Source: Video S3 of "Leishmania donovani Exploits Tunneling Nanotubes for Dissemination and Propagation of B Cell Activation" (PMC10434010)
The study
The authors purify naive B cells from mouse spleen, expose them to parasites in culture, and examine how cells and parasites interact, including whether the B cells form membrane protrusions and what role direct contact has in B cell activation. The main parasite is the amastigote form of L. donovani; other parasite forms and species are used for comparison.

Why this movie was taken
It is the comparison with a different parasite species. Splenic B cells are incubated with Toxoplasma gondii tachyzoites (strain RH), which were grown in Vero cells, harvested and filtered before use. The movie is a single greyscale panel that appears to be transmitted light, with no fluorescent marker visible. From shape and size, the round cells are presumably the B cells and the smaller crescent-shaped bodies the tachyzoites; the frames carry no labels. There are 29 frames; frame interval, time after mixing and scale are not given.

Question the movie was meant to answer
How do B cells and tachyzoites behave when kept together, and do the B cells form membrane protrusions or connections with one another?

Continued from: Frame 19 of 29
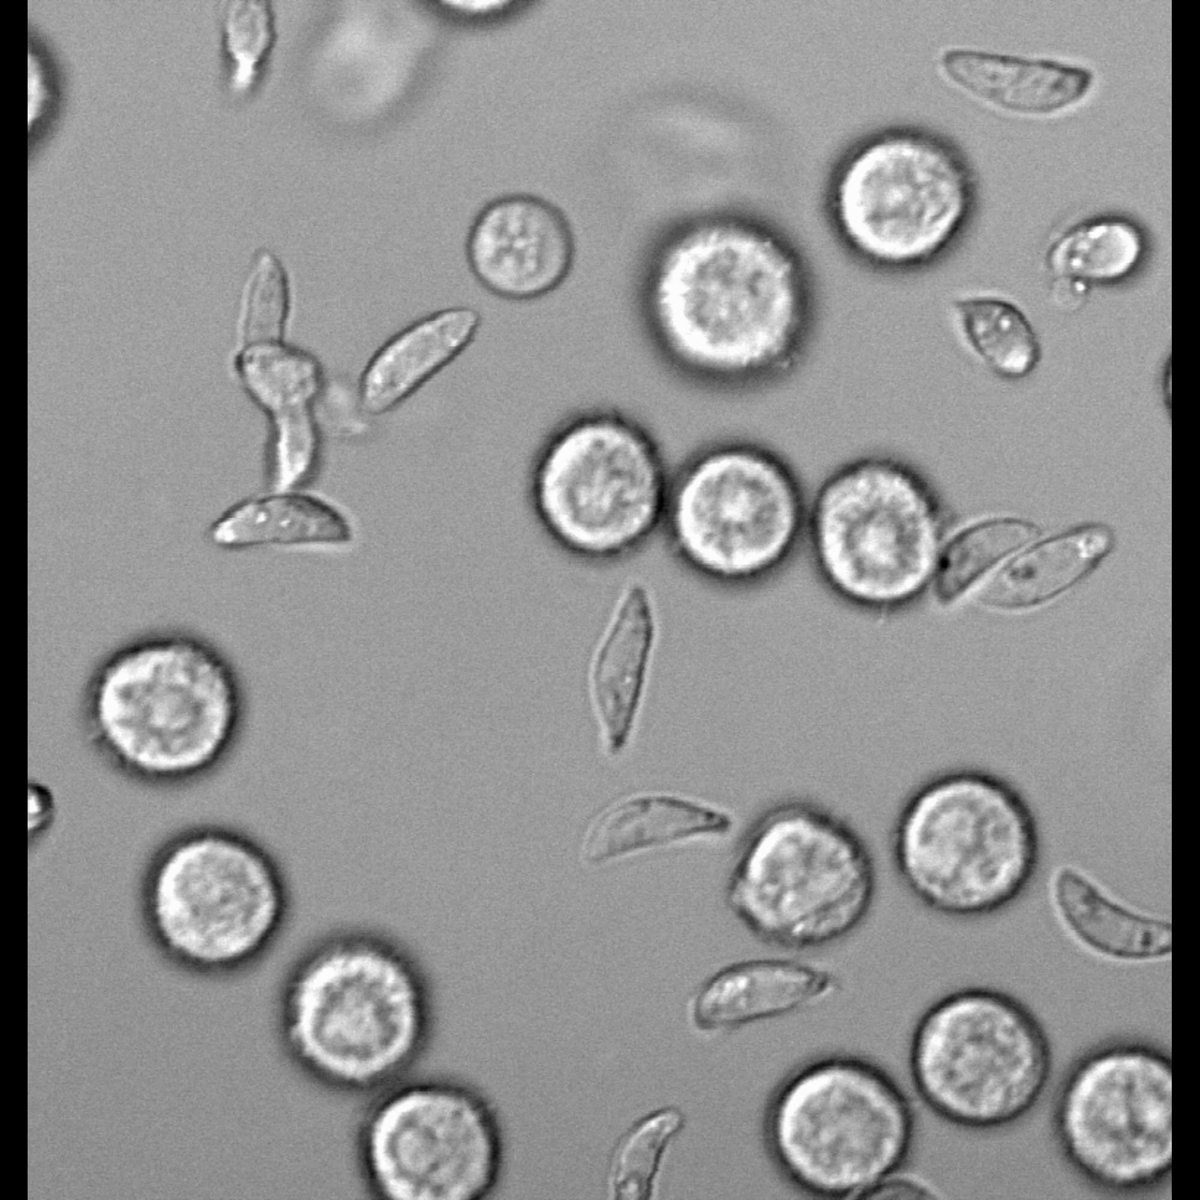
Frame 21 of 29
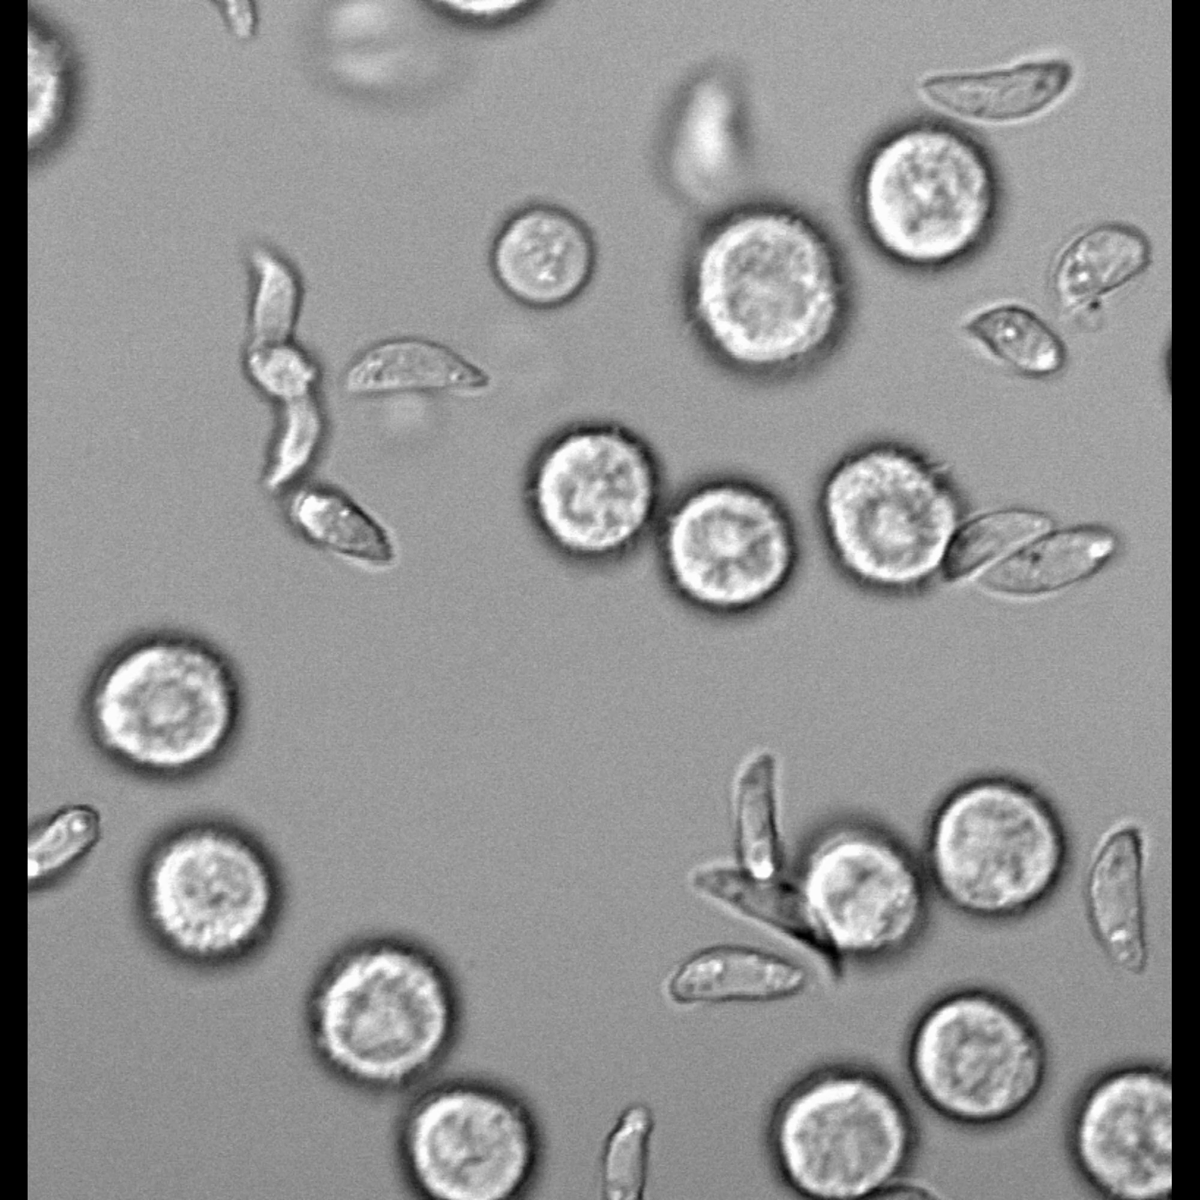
The closest parasite encounter so far forms at the angular B cell. Within one frame step two tachyzoites approach it: one now lies along its edge, partly overlapping it, and the other reaches the first parasite. The nearby third parasite and neighbouring B cell barely move, so whole-field drift is unlikely. If the two kept their order, each moved about one body length, their longest travel yet; if they crossed, one moved nearly two. A short glide or local flow is possible. The contacted cell shifts toward its neighbour and looks smaller, but it has also moved out of focus, so shrinkage is not established. The overlapping parasite keeps its full length, with its tip past the cell margin, so it probably lies over or under the cell.

The row's end cell keeps its tachyzoite contact, strengthening the case for adhesion. Short spikes appear on its shoulder, possibly microvilli or small filopodia. The central B cell moves farther away with no strand between them.

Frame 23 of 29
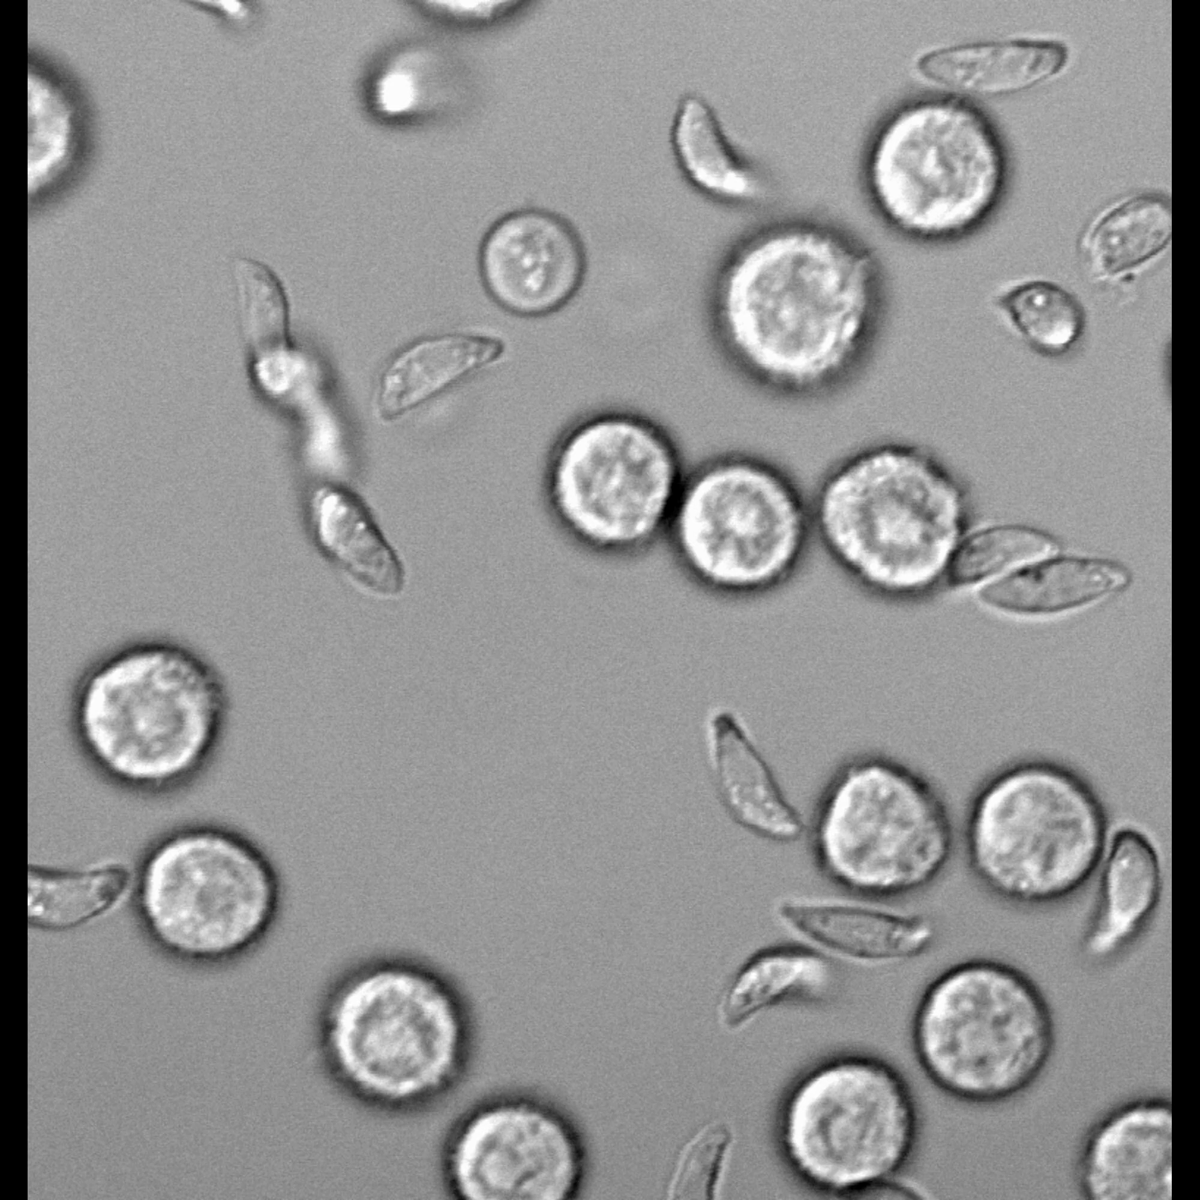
The overlapping tachyzoite was not invading. It comes away whole and lies beneath the B cell, leaving a widening gap, while the cell returns to focus at about its former size. This settles the earlier doubt: the cell's apparent shrinkage was largely focal. A second parasite touches that cell's opposite flank with one tip, then separates. The B cell is left slightly angular, and its brief near-contact with its neighbour opens again without a strand.

The row's end cell still holds its tachyzoite pair, now as its own outline broadens and becomes more angular. Such persistence favours local adhesion, whereas the shape change could be cortical activity or rotation; the parasites keep their length and do not enter. The central B cell moves back toward the end cell and closes against its other neighbour. The dark zone there could be overlapping cell edges, so it does not establish a bridge.

Elsewhere, another tachyzoite swings against a B cell's side, and the joined pair tilts out of focus around its round body.

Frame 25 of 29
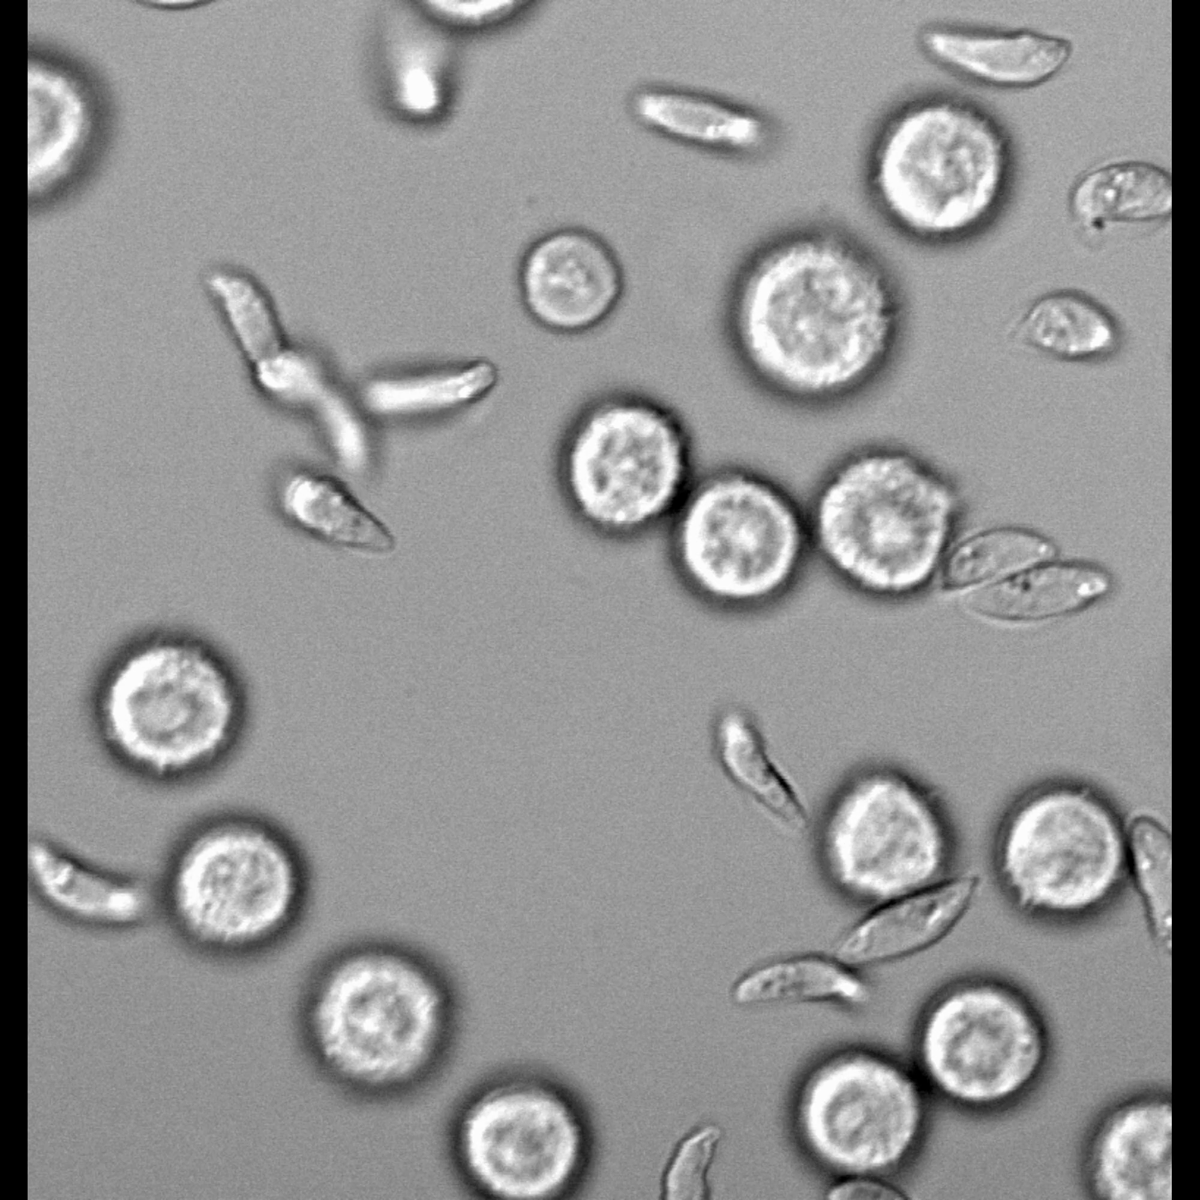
The B cell at the end of the row briefly puts out its clearest process since the early stub. A pointed spike rises from its shoulder, beside but not at the parasite contact, then shortens to an angular corner with fine fringes. Rising and withdrawing within one or two frames fits an actin-supported filopodium or ruffle, though the frame interval is unknown and rotation could also hide it. The large B cell likewise shows a frilled edge on one side with no parasite against it. The tachyzoite pair stays attached to the end cell throughout, further supporting adhesion, and still does not enter.

The angular B cell that had shed its overlapping tachyzoite regains one along its underside. That parasite swings up tip first, then lies lengthwise against the cell at full length, without a constriction. The cell meanwhile draws into a blunt taper on the side away from it, so direct pulling there is unlikely; cortical activity or rotation fits better.

Two lower B cells come together, and the central B cell nears the end cell. Dark zones appear where their margins approach, as between the other row neighbours, which favours overlapping edge contrast over bridges.

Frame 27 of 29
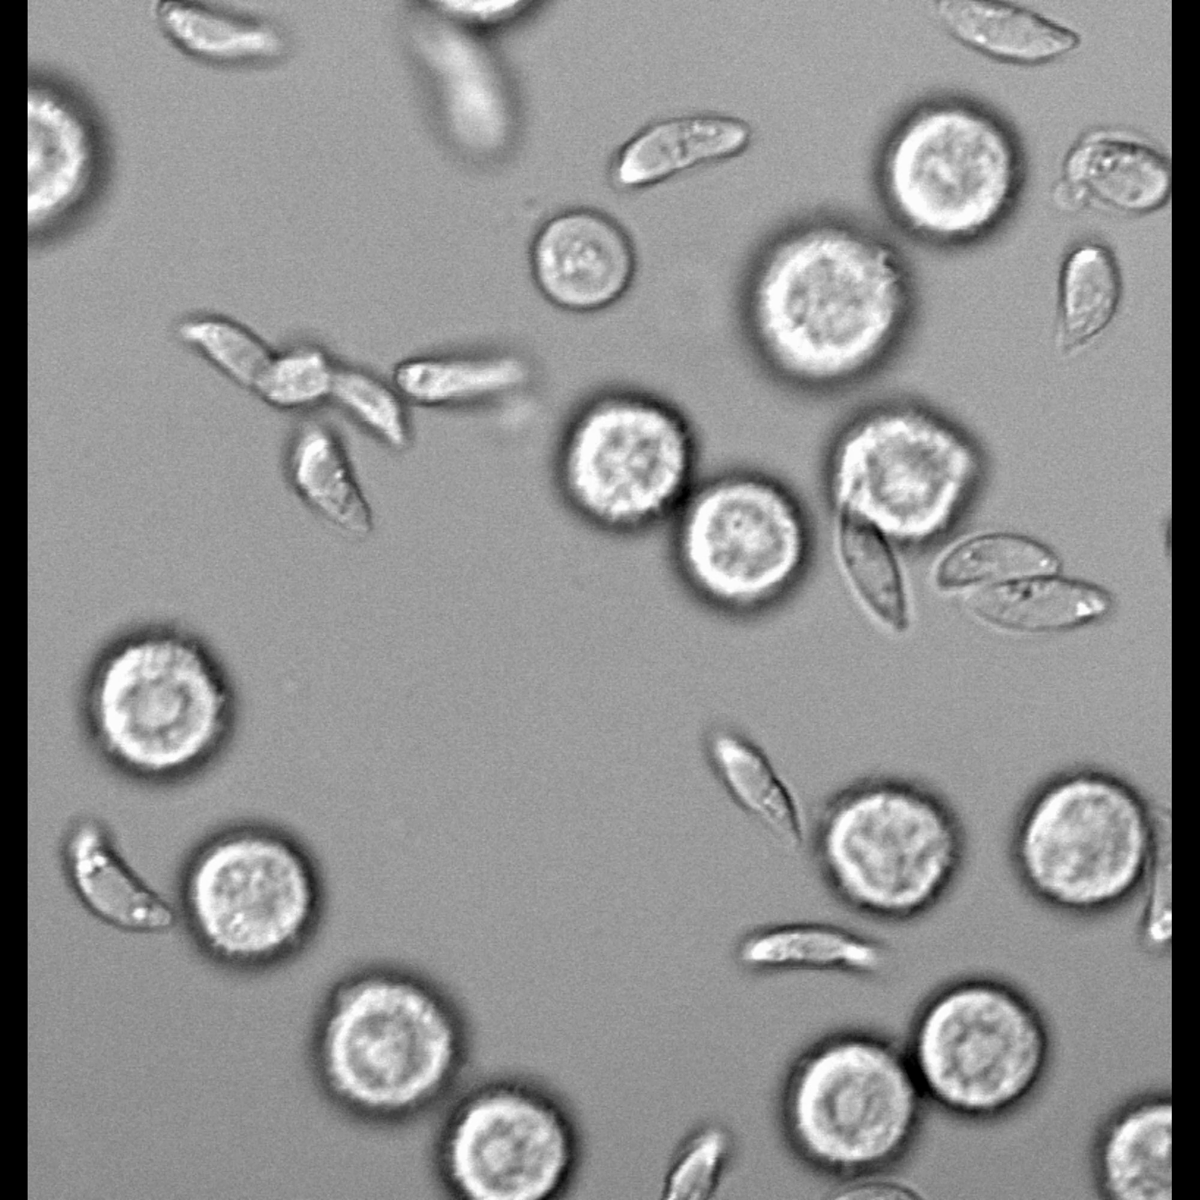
One tachyzoite now appears to glide. If it is the same parasite throughout, it leaves the underside of the tapered B cell, appears above that cell one frame later, then reaches the row's end cell. These steps are about 1.4 and 0.9 body lengths in much the same direction, whereas isolated tachyzoites in this field typically shift only about a seventh of a body length per frame, and its neighbours barely move. Actin–myosin gliding fits this far better than tumbling or flow. Its leading tip overlaps the end cell's margin, but nearly its whole body remains outside. This could be early attachment or entry, or sliding over or under the cell.

The end cell moves off its long-held tachyzoite pair, so that adhesion was reversible. The shift begins before the newcomer arrives, and its angular shoulder persists. The tapered cell rounds up once its parasite leaves; a different tachyzoite touches its flank with one tip, then lets go. A small spike also rises and shortens on the large B cell with no parasite touching it, so contact at that moment isn't required. The central and end cells part without a strand, supporting edge overlap over a bridge.

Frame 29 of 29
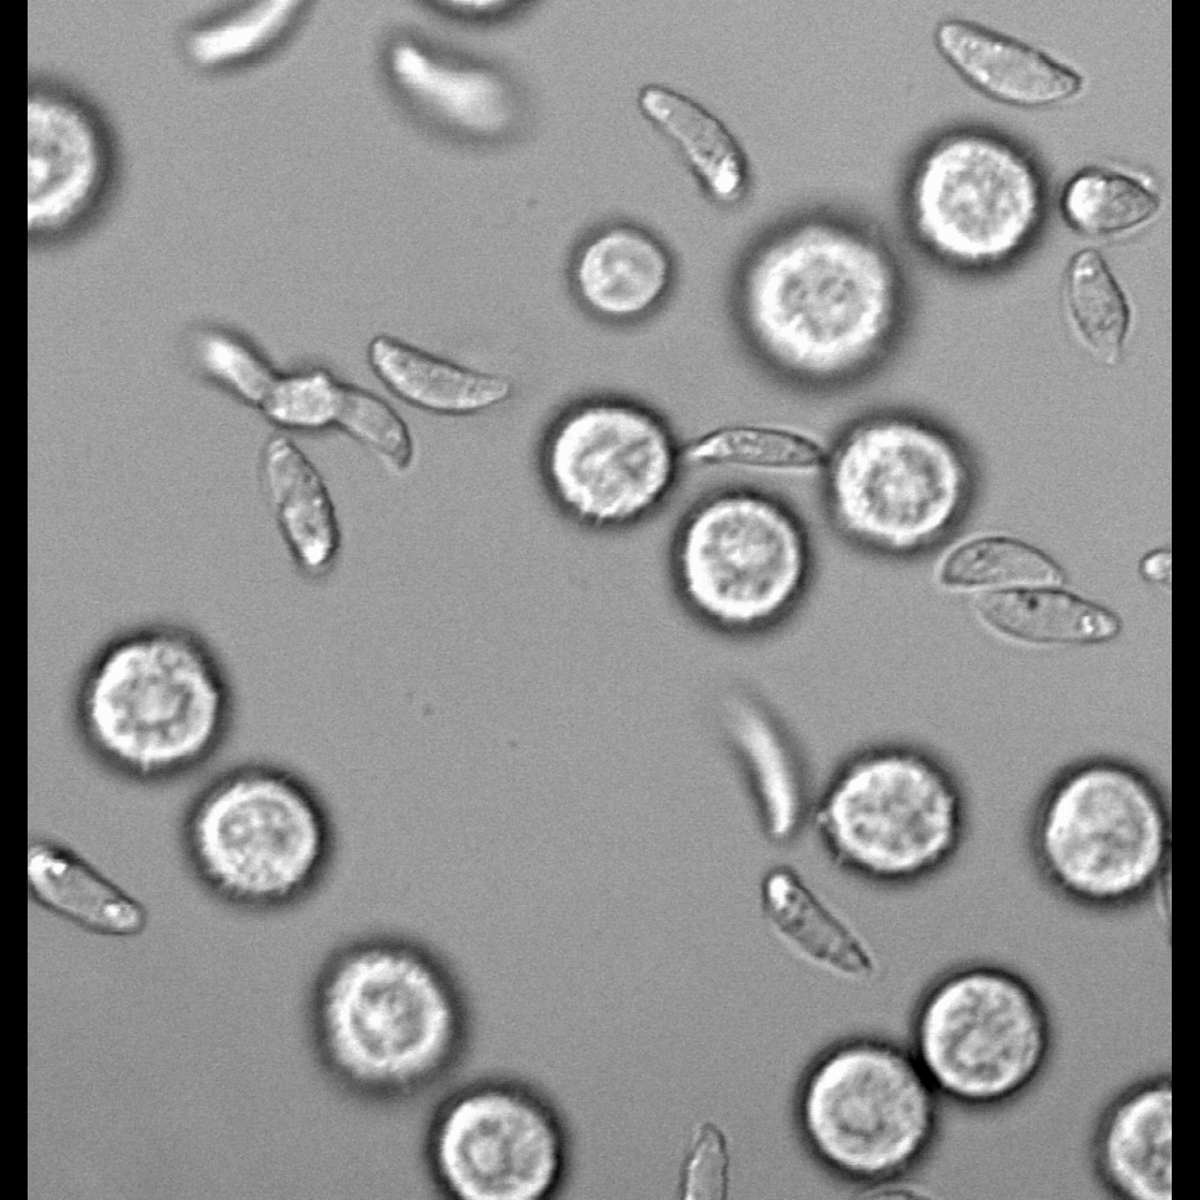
The gliding tachyzoite ends without invading. Its body passes from below the row's end cell's flank to above it while one end stays over the margin, moving about one more body length in nearly the same direction as before. That favours gliding across the flank with the trailing end still touching, although pivoting on a sticky tip is possible. It then slows, and by the last frame it lies at full length outside, its tips nearly touching two B cells. Contact didn't lead to entry. The parasite spans the gap, so this isn't a B cell bridge.

The end cell briefly regains its tachyzoite pair and loses it again, while its angular shoulder rounds up, as expected of reversible cortical activity. The central B cell separates from its other neighbour without a strand, confirming that their dark zone was edge overlap. The formerly tapered B cell gains a tiny bump that persists on the flank that a parasite tip recently touched, facing that parasite across a small gap. It may be a short process, a microvillus or a membrane tether left by the contact.

Overall, B cells here made only small, mostly transient projections, with no clear connection between them.

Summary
Naive splenic B cells and *Toxoplasma* tachyzoites meet repeatedly here, but their contacts are mostly loose and reversible, and no invasion is seen. The interval is unknown, so times are frame numbers. At frame 1 most B cells are round; one is pear-shaped with a frayed end, which shrinks while a ruffle rises opposite (frames 4–5), and both are gone by frame 8. Most tachyzoites turn or tilt in place, probably tumbling passively. At frames 10–13 one B cell bears a short stub toward a tachyzoite pair, no longer visible once the pair closes against it. That cell then stays against the pair until about frame 25, even as neighbours shift, which suggests weak surface adhesion. Another B cell, angular from the start, is touched repeatedly by parasites and tapers and relaxes more than once (frames 14–27). Small spikes rise and shorten (frames 24–27), probably through actin-driven activity of the cortex. From frame 25 to 28 one tachyzoite apparently glides to and past the row's end cell; by frame 29 it lies outside, between two B cells. From other work, entry takes seconds (PMC5101828), but the movie's duration is unknown.

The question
The movie answers this partly. B cells and tachyzoites touch, sometimes for many frames (14–25), then part, with no parasite seen entering. B cells make only small, mostly brief projections: the stub at frames 10–13, the shoulder spike at frame 24, and a tiny bump still present at frame 29. The stub and the bump face nearby parasites; the spike does not. No clear connection joins B cells: neighbours that part leave no visible strand (frames 5, 19, 27, 29). Two lower B cells remain close from frame 25 to 29, but the dark zone between them is probably overlapping edge contrast. A companion movie of the same study, at higher magnification and with its condition not labelled, shows a B cell with several thin processes, the longest about as long as the cell is wide or more, so long processes can be seen without a fluorescent label; nothing like them appears here. Very thin bridges could still escape, later responses could be missed, and without labelled, matched controls the parasite's effect cannot be judged.

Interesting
First, an apparently gliding tachyzoite reaches a B cell without entering (frames 25–29). Its first three steps are about 1.4, 0.9 and 1.0 body lengths per frame, against about a seventh for typical isolated parasites. Naive B cells may offer poor grip, or the parasite may not have been triggered to invade. Contact could still matter, because tachyzoites can inject rhoptry proteins into cells that they do not productively invade (PMC3406079); this movie cannot show that. I am moderately sure of gliding, unsure of the cause. Test: faster imaging of labelled parasites with B cells and permissive fibroblasts, with inside–outside staining, cytochalasin D and an injection reporter.

Second, two tachyzoites stay joined end to end at a round body throughout (clearest at frames 10–29). They may be sisters still attached to a residual body after division, released before separating. I am fairly sure they are linked, less sure how. Test: label the inner membrane complex and actin, and compare gliding and invasion with single parasites.

Third, B cells change shape or form spikes away from parasites as well as near them (frames 4–5, 23–27), so baseline cortical activity may explain some projections. I am moderately sure, because rotation and focus confuse shape. Test: image membrane and actin in three dimensions, with and without parasites.

